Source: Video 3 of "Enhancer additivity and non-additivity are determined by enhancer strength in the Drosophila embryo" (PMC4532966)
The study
The authors film transcription live in early Drosophila embryos carrying large BAC transgenes of the patterning genes hunchback, knirps or snail, with both the primary and shadow enhancers or with one replaced, to test how two enhancers act on one promoter.

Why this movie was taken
It is the overview movie for the snail BAC>MS2 transgene, apparently the version with both enhancers (the caption does not say). The snail coding sequence is replaced by a yellow reporter with 24 MS2 stem loops. Green is maternally supplied MCP::GFP, which is present throughout the embryo and binds the MS2 loops in RNA, so transcription sites are detected as green spots. Red is histone (Histone-RFP), marking nuclei. Single panel, maximum projection, anterior left, "ventral view up", from nuclear cycle 10 to gastrulation. Elapsed time since the start of imaging is printed top left (0 to 141.5 min, 231 frames, about 37 s apart). Embryos were slightly flattened for imaging. No scale bar.

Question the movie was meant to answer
Where and when is the snail reporter transcribed in the early embryo, and how does this change over time?

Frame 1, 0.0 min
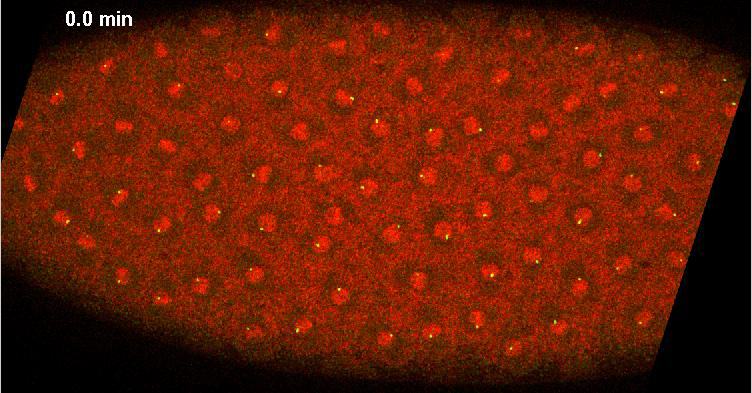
The early fly embryo is a syncytium: nuclei share one cytoplasm and divide in near-synchrony, about every 10 minutes at first, until membranes enclose them in cycle 14. A maternal gradient of Dorsal protein, highest in ventral nuclei, together with Twist, activates *snail* through a proximal (primary) and a distal (shadow) enhancer. Snail protein represses neurogenic genes and commits the ventral band to mesoderm, which later folds inward at gastrulation. Here the BAC makes *yellow* RNA carrying MS2 loops in place of *snail* mRNA. Nascent transcripts gather MCP::GFP into a spot at the active gene, so the spots report ongoing transcription rather than Snail protein. The movie asks which nuclei fire, and how this changes over successive cycles.

The embryo is now around cycle 10, already close to its next mitosis: Histone-RFP marks small, widely spaced nuclei, and several, mostly toward the anterior, have condensed into short bars. The strong cytoplasmic signal probably reflects the large maternal histone store. About fifty nuclei carry a single MCP::GFP spot, often at the edge of the histone mass, as expected if one transgene copy is being transcribed. Active nuclei are scattered along the whole visible length and the full visible width, only slightly commoner toward one flank and intermingled with silent ones, so no mesodermal border is evident yet. The silent nuclei may not have started, may be between bursts, or may already have shut off as their chromatin condenses.

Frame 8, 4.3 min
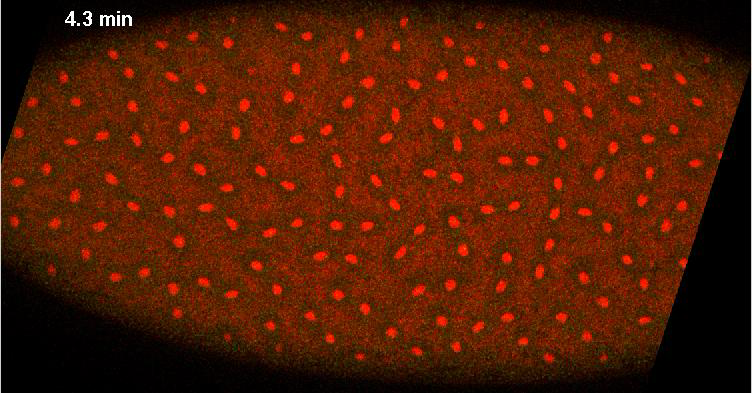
The syncytial nuclei have gone through mitosis together, probably from cycle 10 into 11, and *snail* reporter transcription has shut off with it. As the histone-marked chromatin compacts over the first 2.4 min, MCP::GFP spots fade one by one. A few persist on condensed chromosomes, but almost none remain by anaphase at 3.0 min. Known mitotic effects probably explain this: Cdk1-driven condensation and loss of transcription factors and polymerase block new initiation, while unfinished transcripts are released or aborted.

Anaphase itself takes about a minute. At 3.0 min, sister sets toward the anterior are already parting while many mid-embryo figures are only elongating, consistent with a mitotic wave of Cdk1 activity. The pairs separate along the surface, in varied directions, so both daughters stay in the cortical layer and nuclear density nearly doubles.

The first frame therefore caught nuclei near mitotic entry, so some silent ones may already have shut off. The daughters are still compact and silent.

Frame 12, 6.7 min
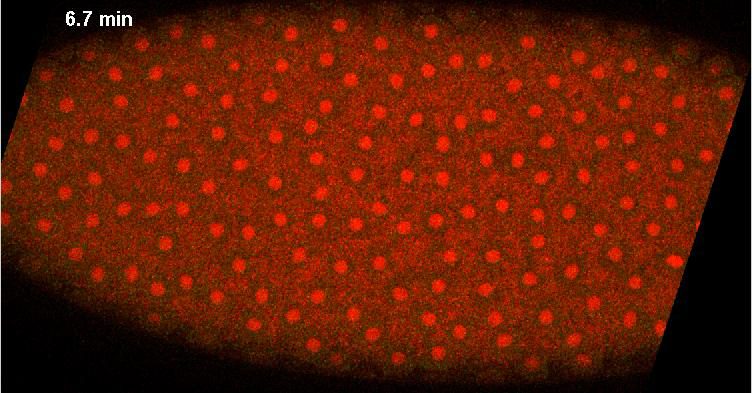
The daughter nuclei are leaving mitosis and entering the next interphase, probably cycle 11, but *snail* reporter transcription has not visibly restarted. Their compact, elongated telophase chromatin becomes rounder over about the first 1.2 to 1.8 min, then swells modestly into small discs, in near-synchrony. This fits falling Cdk1 activity, chromosome decondensation and nuclear envelope reassembly, with renewed import inflating the nuclei, although neither envelope nor import is labelled here. Nuclear number holds steady and sisters stay apart, as expected now that division is complete.

No convincing MCP::GFP spot appears in any nucleus, about 3.7 min after the anaphase frame, so the silence extends beyond mitosis itself. The nuclei probably still need to regain Dorsal, Twist and Zelda, reopen the enhancers, and load enough polymerases carrying MS2 loops. In early fly embryos, replication also starts almost immediately after mitosis. Weak initiation could already be under way, hidden by unbound MCP::GFP.

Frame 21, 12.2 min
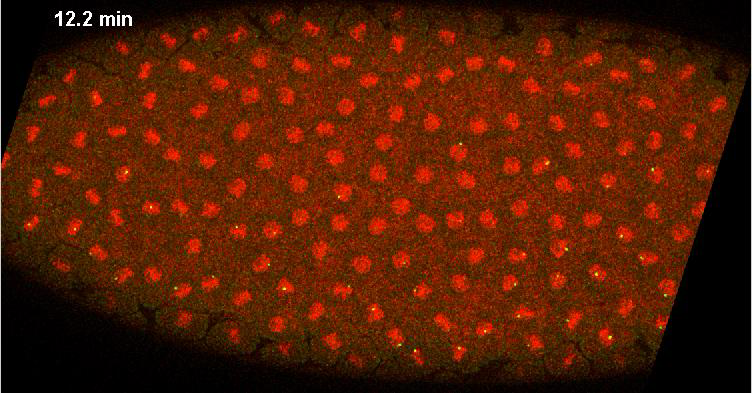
*snail* reporter transcription restarts in the new interphase, probably cycle 11, and is already running into the next mitosis. The first few MCP::GFP spots appear at 8.5 min, about 5.5 min after anaphase, as the nuclei swell. More nuclei join and many spots brighten by 10.4 to 11.0 min, as expected if polymerases carrying MS2 loops accumulate on the gene. Most spots stay with the same nucleus across frames, so activity looks sustained over these minutes.

Active nuclei extend along the embryo but are concentrated on one flank and rare on the other, with silent neighbours among them. This uneven distribution probably reflects the Dorsal gradient, with the ventral midline turned toward the active flank.

By 12.2 min chromosomes are condensing: anterior nuclei and some near the posterior already form bars resembling metaphase plates, while mid-embryo nuclei are still rounded, suggesting mitotic waves moving inward from the ends. Many spots remain on condensing chromatin, probably unfinished transcripts. Interphase thus left only about 3 to 4 min of detectable transcription.

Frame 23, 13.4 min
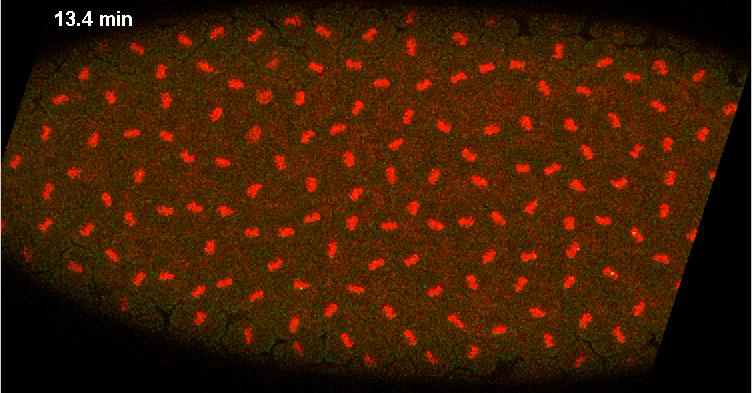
The syncytial nuclei have moved together into metaphase, and *snail* reporter transcription is shutting off for the second time. The mid-embryo nuclei, still rounded at 12.2 min, compact into bars mostly within about 40 s. Anterior plates already present then have not separated 1.2 min later, so the middle has caught up while the ends wait, probably for the spindle checkpoint to be satisfied. A few anterior nuclei stay rounder, either lagging or forming plates seen face-on.

MCP::GFP spots thin out as chromatin compacts. Fewer remain at 12.8 min, and only about four at 13.4 min, most of them toward the posterior on the active flank. The loss thus occurs before sister chromatids part, supporting a block to initiation plus release or abortion of unfinished transcripts. Some spots surviving on plates show that nascent RNA can briefly outlast condensation; these may have held more polymerases or lost them later. Anaphase is not yet visible.

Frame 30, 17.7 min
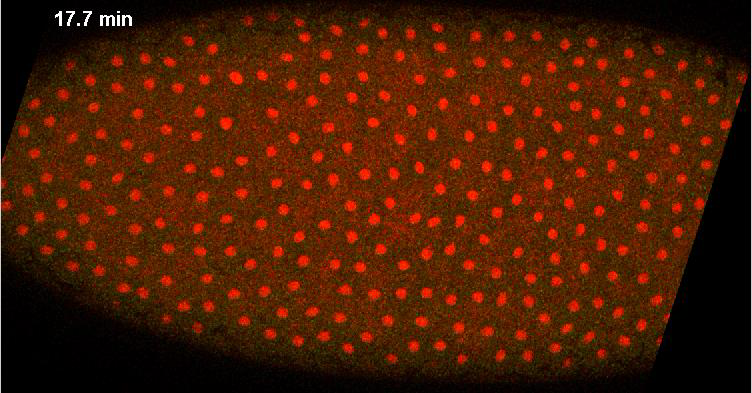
The syncytial nuclei finish their second division on film, probably from cycle 11 into 12, and *snail* reporter transcription remains off. Chromosomes hold at metaphase through 14.6 min, so the earliest anterior plates waited at least 2.4 min. By 15.8 min sisters are well apart toward both ends but still close in mid-embryo, so anaphase follows the inward order of condensation, consistent with waves of falling Cdk1 activity. Daughters are elongated at 16.4 min and round by 17.7 min, as expected if chromosomes are decondensing and envelopes re-forming.

Two of the rounder anterior nuclei never resolve into separate pairs; each leaves one larger, brighter nucleus. They may have failed to segregate their chromosomes, or their spindles pointed inward and the projection superimposes the daughters.

The last MCP::GFP spots disappear before sisters visibly part, and none has returned about 2 to 3 min after anaphase onset. This repeats the previous cycle's silence, which probably includes the time needed to reactivate the gene.

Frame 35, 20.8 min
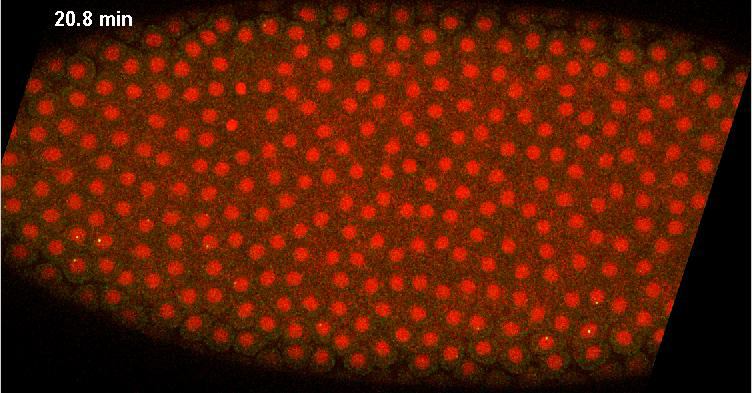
*snail* reporter transcription is restarting in the interphase that is probably cycle 12. One nucleus near the posterior on the active flank lights up at 20.1 min and keeps its MCP::GFP spot at 20.8 min, when about ten others have joined, several near the anterior end. That is roughly 5 min after anaphase, close to the previous cycle's delay, so the lag looks reproducible.

Nuclei swell steadily first, as expected from import and chromatin decondensation, and those in mid-embryo remain somewhat smaller. The brightest early spots lie toward the two ends, which left mitosis first, so the mitotic wave may help stagger activation. With so few spots, chance could also explain this. Activity again favours the same flank, consistent with high Dorsal there.

The two abnormal anterior nuclei stay compact and bright while their neighbours expand. This favours failed segregation over superimposed healthy daughters. In other fly embryos, such damaged nuclei are often dropped from the cortex, but that is not visible here yet.

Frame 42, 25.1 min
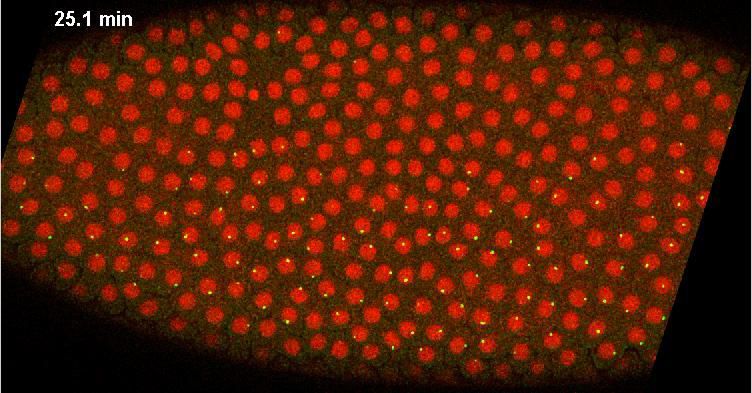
*snail* reporter transcription spreads through most nuclei of a broad ventral band in probable cycle 12, from about ten MCP::GFP spots to over a hundred in 4.3 min. Activation begins near the two ends and fills mid-embryo by about 23 min, strengthening the idea that earlier exit from mitosis gives a head start. In the anterior, nuclei nearer the band's centre fire first, while those toward its dorsal edge join later, often with weaker spots, probably because they have less Dorsal and Twist. Beyond that edge nuclei are nearly all silent, with rare isolated spots. The border is clearer than last cycle but still ragged.

Most spots persist and brighten as nuclei enlarge, suggesting that polymerases load repeatedly. No nuclei are visibly condensing yet.

One abnormal anterior nucleus shrinks at 22.0 min and is gone by 23.2 min, leaving a gap. It was probably dropped from the cortex, supporting failed segregation; the other remains, small and compact.

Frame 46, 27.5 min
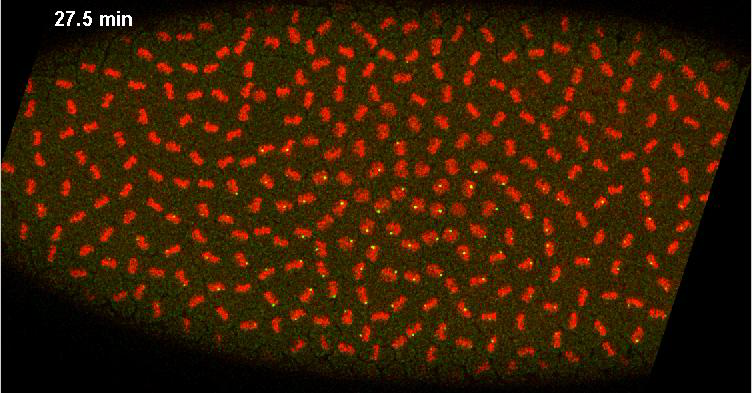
The third mitotic wave on film, probably ending cycle 12, is shutting off *snail* reporter transcription region by region. Nuclei are still round at 25.7 min. By 26.3 min, anterior chromatin compacts into bars, followed at 26.9 min by the posterior, while many mid-embryo nuclei remain rounded at 27.5 min. This inward sweep takes at least 1.2 min, consistent with Cdk1 activation spreading through shared cytoplasm. No sister sets have separated.

MCP::GFP spots follow the same order: many anterior spots survive early compaction but most vanish by 27.5 min, while less-condensed mid-embryo nuclei in the ventral band keep theirs. The surviving patch therefore reflects mitotic timing, not a new expression domain. Local loss within about a minute of condensation favours release or abortion of transcripts, since normal completion would probably take longer.

Detectable transcription lasted about 6 min in the earliest nuclei, longer than last cycle. The remaining abnormal nucleus stays roundish while its neighbours form plates.

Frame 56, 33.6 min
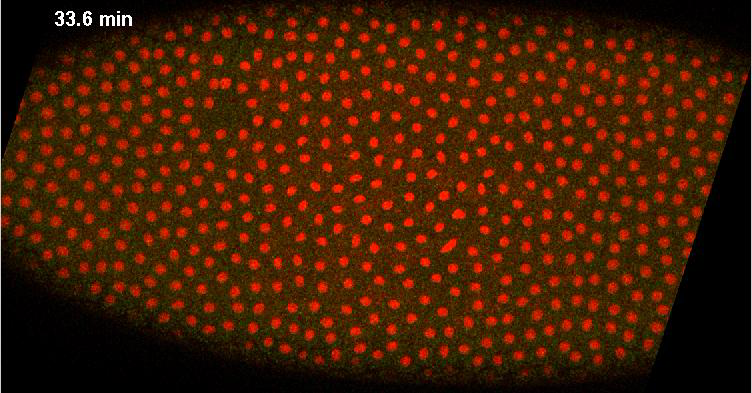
The syncytial nuclei complete their third division on film, probably passing from cycle 12 into 13, and *snail* reporter transcription falls silent everywhere. The mid-embryo patch of MCP::GFP spots is almost gone by 28.7 min, once those nuclei have also formed plates, which supports mitotic timing rather than position as the reason it lasted longer.

Plates are still intact at 29.3 min, so anterior chromosomes stayed condensed for about 3 min or more before parting. By 30.6 min anterior sisters are well separated, posterior ones are just splitting, and mid-embryo plates still wait; these divide over the next 1 to 2 min. Anaphase again sweeps inward, with the anterior leading, probably as Cdk1 activity falls.

By 33.6 min the more numerous daughters are round and silent, with mid-embryo nuclei smaller and sometimes still elongated. One spindle-shaped nucleus and a large neighbour there may be late or have failed to segregate.

The remaining abnormal anterior nucleus dims through mitosis and is no longer distinguishable, probably having sunk from the cortex.

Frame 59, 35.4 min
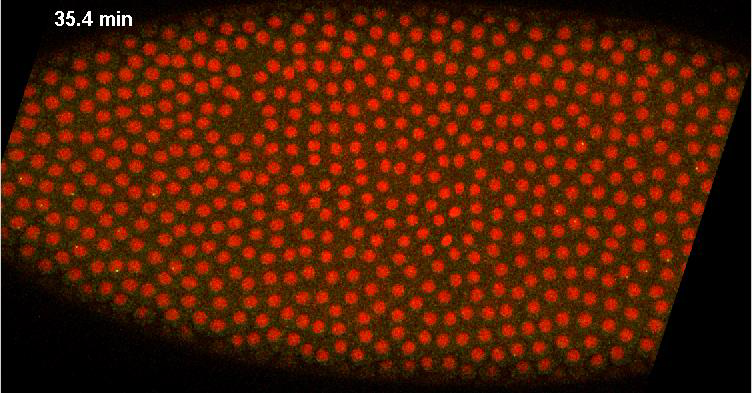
*snail* reporter transcription is restarting in the interphase that is probably cycle 13. About a dozen weak MCP::GFP spots have appeared by 35.4 min, with at most one or two faint candidates near the posterior 0.6 min earlier. They form two groups, one near each end and mostly within the previous ventral band, while mid-embryo stays silent. This is the third restart roughly 5 min after anaphase at the ends, so the delay is reproducible. The start from the ends is clearer than in cycle 12, where only a handful of early spots showed it; in cycle 11 the first spots were scattered along the embryo. The repeat makes chance a poorer explanation: nuclei leaving mitosis first probably regain activators and load polymerase first, and the effect shows more clearly as the mitotic wave slows.

Nuclei swell throughout, as expected from decondensation and import, with those in mid-embryo still smaller and brighter. The spindle-shaped nucleus there rounds up but stays single, compact and bright like its large neighbour, making failed segregation more likely. The gap left in the anterior persists, and two nuclei beside it now touch or overlap, possibly failed sisters.

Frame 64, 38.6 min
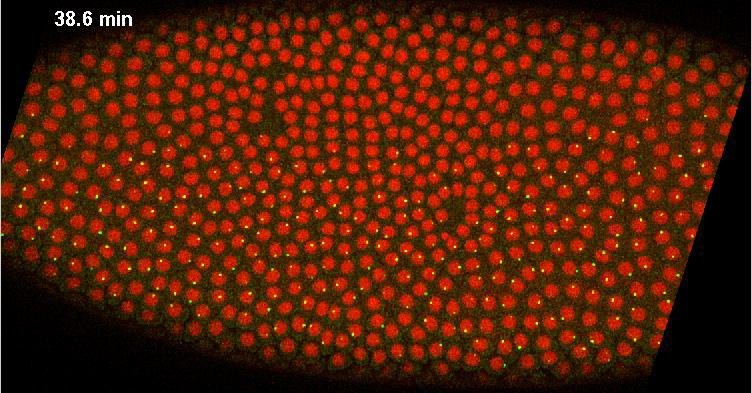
*snail* reporter transcription now fills the broad ventral band in probable cycle 13, rising from about a dozen weak MCP::GFP spots to roughly two hundred and fifty in 3.2 min. Both ends recruit many nuclei by 36.7 min, and mid-embryo catches up mainly from 37.3 to 38.0 min, again following the order of mitotic exit. Individual spots usually persist and brighten over 1 to 2 min, as expected when successive polymerases load onto the gene.

Most band nuclei are now active, and those beyond its dorsal side are nearly all silent. In the anterior, some near-border nuclei light up as early as 36.0 min, with only slight dorsal spread afterward. The edge lag seen in cycle 12 is therefore weaker, perhaps because Dorsal and accumulated Twist now exceed the enhancers' threshold sooner.

Of the two abnormal mid-embryo nuclei, one disappears by about 38.0 min, leaving a gap, and the other shrinks to a small remnant, probably as they drop from the cortex.

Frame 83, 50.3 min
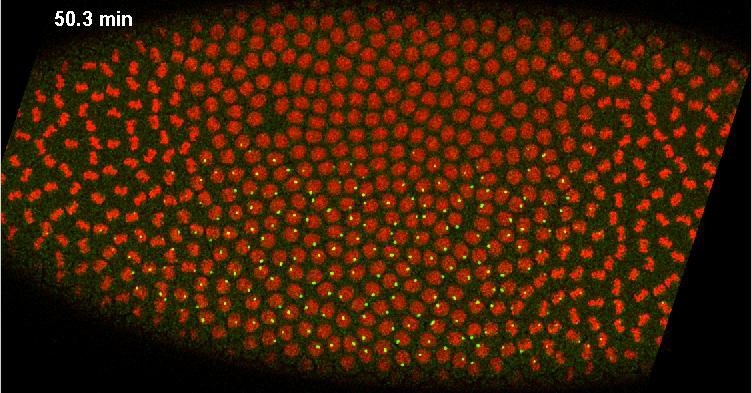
The lengthened interphase, probably cycle 13, gives *snail* its longest transcription window so far, before a fourth inward mitotic wave begins to close it. Most ventral-band nuclei carry MCP::GFP spots through 48.4 min, so the earliest active end regions sustain expression for about 13 min, against 6 min last cycle. In other embryos, slower replication and Chk1 signalling delay Cdk1 activation at this stage. The band's dorsal edge barely moves, suggesting that extra time adds RNA output more than new territory. Mid-embryo nuclei also swell, catching up with those at the ends, and neighbours largely close the gap left by the lost nucleus.

End nuclei, still mostly rounded at 48.4 min, have formed plates by 50.3 min and lost nearly all their spots. Mid-embryo nuclei stay rounded, but their mottled histone signal suggests early condensation, and they keep bright spots. Intermediate nuclei at the wavefront are partly compacted, some still with spots. Again mitotic timing, not a changed expression domain, trims the band; no sister sets have clearly separated.

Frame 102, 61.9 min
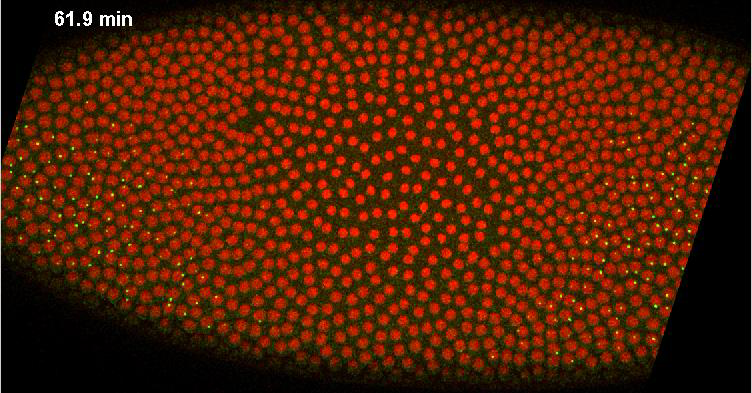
The syncytial nuclei complete their fourth division on film, probably passing from cycle 13 into 14, and *snail* reporter transcription has already restarted at both ends. MCP::GFP spots shrink to a mid-embryo patch by 52.1 min and to about a dozen by 53.9 min as condensation closes in, again tracking mitosis. Anterior sisters are parting by 53.3 min and both ends by 53.9 min, yet some mid-embryo chromosomes are still in plates at 57.0 min and separating at 58.2 min. This anaphase wave takes about 4 to 5 min, against 1 to 2 min last cycle. In other embryos, such waves slow as Chk1 restrains Cdk1 activation.

The first few spots appear at both ends by 59.4 min, roughly 6 min after end anaphase, so the delay is similar or slightly longer. By 61.9 min about a hundred and sixty nuclei are active, nearly all toward the two ends and within the former ventral band. Mid-embryo nuclei remain small, compact and silent, probably still importing activators and decondensing, so the central gap reflects cell-cycle age rather than repression.

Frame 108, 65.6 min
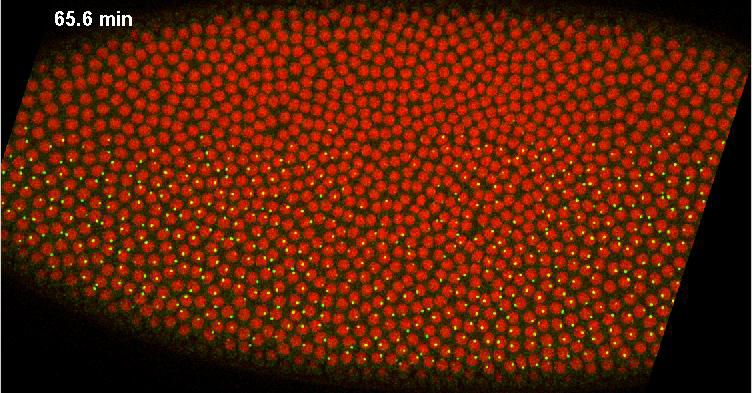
*snail* reporter transcription now fills in the mid-embryo gap, re-forming a continuous ventral band in probable cycle 14. MCP::GFP spots first multiply at both ends, then advance inward. A few faint ones reach the late-dividing centre by about 63.7 min, and many follow by 65.0 to 65.6 min, though they remain sparser there. Because these nuclei were still separating at 58.2 min, their delay of roughly 6 to 7 min resembles that at the ends, supporting cell-cycle age rather than repression as the cause of the gap. Nuclei beyond the band's dorsal edge stay almost entirely silent despite swelling too, so mitotic exit permits transcription, while Dorsal and Twist probably decide where it happens.

Mid-embryo nuclei enlarge and become more closely packed without dividing, as nuclei shift in from the crowded flanking regions. The cortical cytoskeleton probably relaxes back after the mitotic wave, evening out the spacing before cell membranes form, and the small anterior gap nearly closes.

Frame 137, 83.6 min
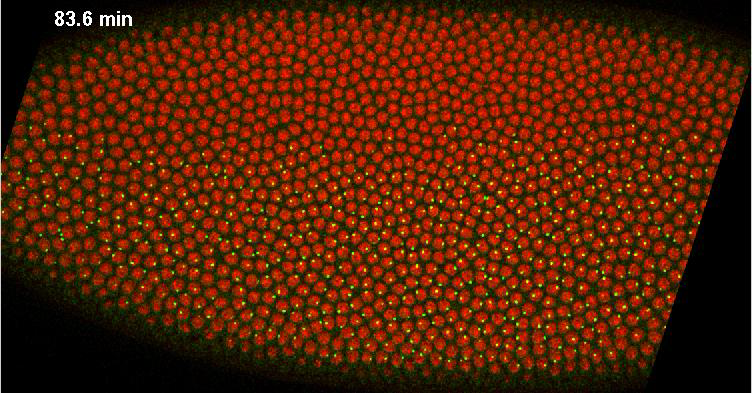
The embryo settles into the long interphase of cycle 14, and *snail* reporter transcription becomes a continuous, sustained ventral band. Mid-embryo nuclei complete the band by about 68.7 to 71.7 min, removing the last trace of the division wave. Nearly every nucleus in the band's centre is then active, with no chromatin condensation. Transcription at the ends has now run for over 20 min, longer than in any earlier cycle, probably through repeated polymerase loading. After about 71 min, activity slips a little: visible MCP::GFP spots fall by roughly a tenth by 83.6 min and dim slightly, leaving some anterior and dorsal-edge nuclei without one, perhaps because of bursting or lower output. The dorsal border stays ragged but hardly moves, consistent with stable positional input from Dorsal and Twist.

Mid-embryo nuclei crowd together until about 70 min, then spread apart gradually without enlarging, so that their local density has fallen by about a sixth by 83.6 min. The earlier inward shift thus overshot before relaxing, like the spring-like nuclear movements described after mitotic waves in other embryos. The more even lattice suits cellularization, which is probably under way, although membranes are unlabelled.

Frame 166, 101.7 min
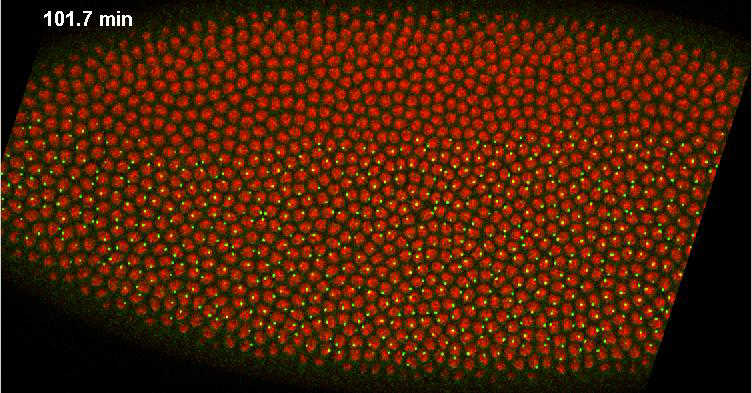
The *snail* reporter dips and then recovers in probable cycle 14 while its ventral band sharpens. Between 83.6 and about 91 min, fewer nuclei within the band carry MCP::GFP spots (from about 92 to 82 percent near its centre) and the spots dim. They return by 98 to 101.7 min, most obviously in the anterior half. Background MCP::GFP barely changes and nuclei stay in view, so bleaching or loss of nuclei cannot explain a reversible dip. Output probably fell and rose again, although a shift of genes in depth is possible.

Along the mid-embryo and posterior dorsal edge, patchy nuclei fill in gradually from the mid-80s, reaching a steeper on/off boundary by 101.7 min: in mid-embryo, a nearly complete row of active nuclei now abuts mostly silent ones. Far more edge nuclei switch on than off, mostly within the existing ragged border. In other embryos, cooperative activation by Dorsal and accumulating Twist helps sharpen this border, and that could explain the filling here.

Nuclei neither condense nor divide, so transcription at the ends has run for roughly 40 min without mitotic interruption. Nuclear outlines become about a tenth smaller and less round, consistent with nuclei elongating inward during cellularization, though depth and membranes are not visible. No ventral furrow has formed. A small gap on the dorsal flank may mark a nucleus lost from the cortex.

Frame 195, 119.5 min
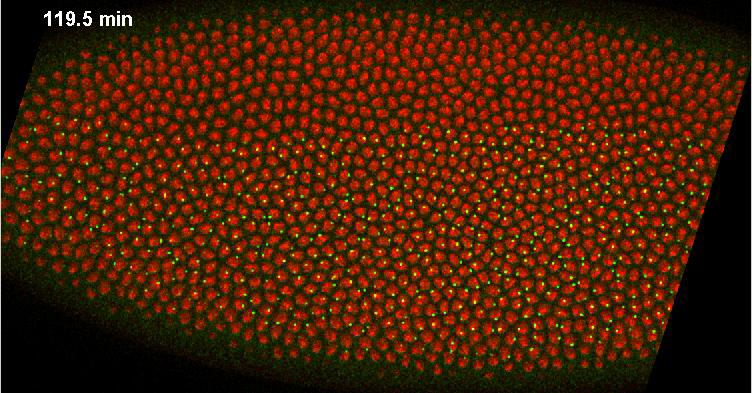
The embryo brings *snail* reporter transcription to its peak in late cycle 14 and then begins to lose it, after close to an hour of activity at the ends. MCP::GFP spots are most numerous from about 103 to 111 min, when some 95 percent of nuclei in the band's centre are active, probably because stable Dorsal and Twist keep polymerases loading. By 119.5 min about an eighth of the spots are gone, most clearly in the anterior, perhaps through bursting or early decline. Chromatin does not condense, so mitosis is not the cause.

The band gains about one row of nuclei along its near dorsal edge, mostly by 110.9 min. Nuclei followed individually there switch on without moving dorsally, so this is recruitment rather than a rolling of the sheet. The last row may simply reach threshold late, as Twist accumulates. Along the opposite flank, spotless nuclei increase only after about 111 min, as nuclei there move slightly outward toward the curved edge of the embryo. Depth may therefore hide their spots, and a true border cannot be read there.

Nuclei keep about the same surface area but look more angular, consistent with advancing cellularization. Ventral nuclei do not yet converge or sink, so no furrow is evident.

